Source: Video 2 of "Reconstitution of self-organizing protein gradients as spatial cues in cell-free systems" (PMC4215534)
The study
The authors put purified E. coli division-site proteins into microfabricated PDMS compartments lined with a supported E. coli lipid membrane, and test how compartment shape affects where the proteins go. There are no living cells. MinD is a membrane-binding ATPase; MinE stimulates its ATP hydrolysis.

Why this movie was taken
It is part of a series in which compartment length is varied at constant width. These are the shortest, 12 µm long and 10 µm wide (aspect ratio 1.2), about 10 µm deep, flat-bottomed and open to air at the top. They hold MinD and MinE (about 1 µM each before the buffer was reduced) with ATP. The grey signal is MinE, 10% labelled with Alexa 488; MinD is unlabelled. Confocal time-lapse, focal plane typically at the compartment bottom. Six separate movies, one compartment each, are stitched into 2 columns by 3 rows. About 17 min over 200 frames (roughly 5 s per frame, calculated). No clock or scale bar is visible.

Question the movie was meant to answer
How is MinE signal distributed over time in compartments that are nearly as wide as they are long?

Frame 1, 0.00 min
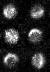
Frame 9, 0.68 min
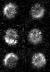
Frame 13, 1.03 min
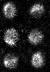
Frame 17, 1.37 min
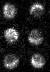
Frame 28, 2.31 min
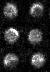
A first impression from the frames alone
Alternation contains a repeatable chiral component: old crescents retract from one end and drift counterclockwise. Seen: at lower left, MinE on the upper left side repeatedly withdraws from its upper end and survives last at the left or lower left (about 0.94-1.03, 8.20 and 14.01-14.10 min). At upper right, the upper crescent shifts from the top toward upper left, left or lower left before release (4.78 to 6.24, 9.23 to 11.36, and 14.52 to 17.00 min). Some lower right crescents also finish nearer the right wall, though less clearly. A symmetric pole-to-pole oscillation would shrink evenly or at random ends. Inference: these zones may be mixed modes, part alternation and part slow rotation, with the crossing cancelling most of the net turn. Compartment asymmetry is the main alternative.

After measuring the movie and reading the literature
Short-chamber Min alternation sometimes flips with a skew
In two of six nearly round artificial chambers, the bacterial Min proteins that hop from side to side let go from the same end of their crescent in 7 of 12 hops, mostly on one side of the chamber, while neighbouring chambers turn either way and one reverses, so no shared handedness is seen.

Min proteins normally hop between the ends of an elongated compartment. Here the chambers are so nearly round that ends are poorly defined. The first reader saw that in two steady alternators each old MinE crescent drifts counterclockwise and lets go from one end.

The deciding test, turning the chip, cannot be run, and one result is against the idea: the upper right chamber's net turn does not beat surrogates (p=0.15).

What is seen is narrower than described. From start to end of a complete half-cycle the crescent centre turns counterclockwise in 11 of 12 cases, averaging 45 degrees at upper right and 43 at lower left. A stricter trim roughly halves this, and early lower crescents then barely move. In the last frames the clockwise end has pulled back alone in 7 of 12 half-cycles, 5 of 6 upper but 2 of 6 lower; raw frames show it. At mid half-cycle neither end is favoured (6 against 5, one tie). Twelve short chambers in Video 1 average 2 degrees of drift; their ends were not measured, and they are an imperfect control because Video 2 was assembled from aberrant chambers.

Timing matters. While holding, upper right crescents on both sides creep toward the left wall, as in a lopsided chamber; lower left hardly moves. The shared counterclockwise part is mostly in the release. In 13 of 14 flips the short path continues that way, a weak inference where flips are near 180 degrees. Only lower left beats surrogates (p=0.014), and the same test is positive in 4 of 24 Video 1 chambers.

"Chiral" should not mean handed. Lower right makes about 3.4 counterclockwise turns, then about 8 clockwise; upper left starts counterclockwise, then splits both ways; the middle pair show no significant sense. I infer, without a direct test, nearly equivalent side-to-side modes that mix or rotate, with the sense chosen chamber by chamber (about 55%). Fixed chamber asymmetry (about 33%) is a serious rival, strengthened by the upper-lower imbalance.

The paper reports only that the axis sometimes strays, as a transition toward round-compartment patterns. Nearest is a MinE mutant in the same compartment type, with one-way and two-way rotations. Rotation dominates low-aspect closed chambers, and a model gives rotating patches that switch sense. What is left as new is modest: a release skew in two chambers and one reversal.

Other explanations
1. Fixed compartment asymmetry (tilt, taper, membrane, centring): about 33% as main cause and a likely contributor. For: UR crescents on both sides creep toward the left wall during the hold; one-ended release in 5 of 6 upper but 2 of 6 lower crescents; time-mean signal brighter at upper left in UR and LL; compartment profiles vary in fabrication. Against: at release, the two late lower crescents end toward the right while upper ones end toward the left, which one sticky spot does not explain; an oblique asymmetry could. LR's reversal shows that the sense is not locked in that compartment only.
2. Handedness shared by all compartments: about 2%. Against: both senses in one movie, reversal in LR, Video 1 means straddling zero.
3. Measurement artefact (centre choice, raster scan, compression): about 5%. For: three of 18 centre offsets shrink the drift and trimming roughly halves it. Against: sign kept in 18 of 18 offsets; visible in raw frames; same code gives near zero in Video 1 and both senses in LR.
4. Chance: about 5%. For: few, selected, dependent half-cycles. Against: 11 of 12 complete half-cycles CCW. Agreement in sign between two selected compartments is uninformative.

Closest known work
Nearest: PMC5473585 (opened at passages): same PDMS compartment type, 35 x 10 um, MinE L3E mutant; unidirectional rotations, bidirectional rotations via both poles, irregular pole-to-pole oscillations; its mode counts allow for switching within one compartment. Same kinds of mode; differs in mutant and shape. Left as new: wild-type-type MinE in 12 x 10 um compartments, release skew in 7 of 12 half-cycles of two alternators, and one reversal.
PMC5217063 (opened at passages): 553 closed chambers; rotations dominate at low aspect ratio; oscillation proposed to be a spiral cut short. No per-half-cycle sense in the passages read.
PMC3854456 (opened at passages): thick cells and model; noise gives a rotating patch whose sense switches, resembling the LR reversal.
PMC4923923 (opened at passages): live shaped cells with longitudinal, diagonal, rotational and transverse modes and transient intermediates.
PMC9177070 (opened at passages): travelling versus standing waves in artificial cells.
Zieske and Schwille 2013 (round compartments, cited by the source) was not found or opened and may already show rotation.

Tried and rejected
(1) That Video 2's compartments are Video 1's small ones re-cropped, which would give chip orientation: best dipole correlation about 0.44, no convincing match. (2) A handedness shared by all six: signs differ and LR reverses. (3) Steady slow rotation through the hold: UR lower crescents creep CW and LL hardly moves. (4) One fixed bright spot: explains UR's hold drift but not all release sides. (5) Outline fits: p90 outlines give 83-88 deg and apparent aspect 1.10-1.17, but mix signal with shape. (6) My own earlier wording that the CCW end never withdrew first was wrong: at mid half-cycle it had shrunk more in 5 of 12. (7) The orbit-chirality test on Video 1 gives p<0.05 in 4 of 24 compartments (three CCW, one CW), more than the roughly one expected, so LL's p=0.014 should be read cautiously.

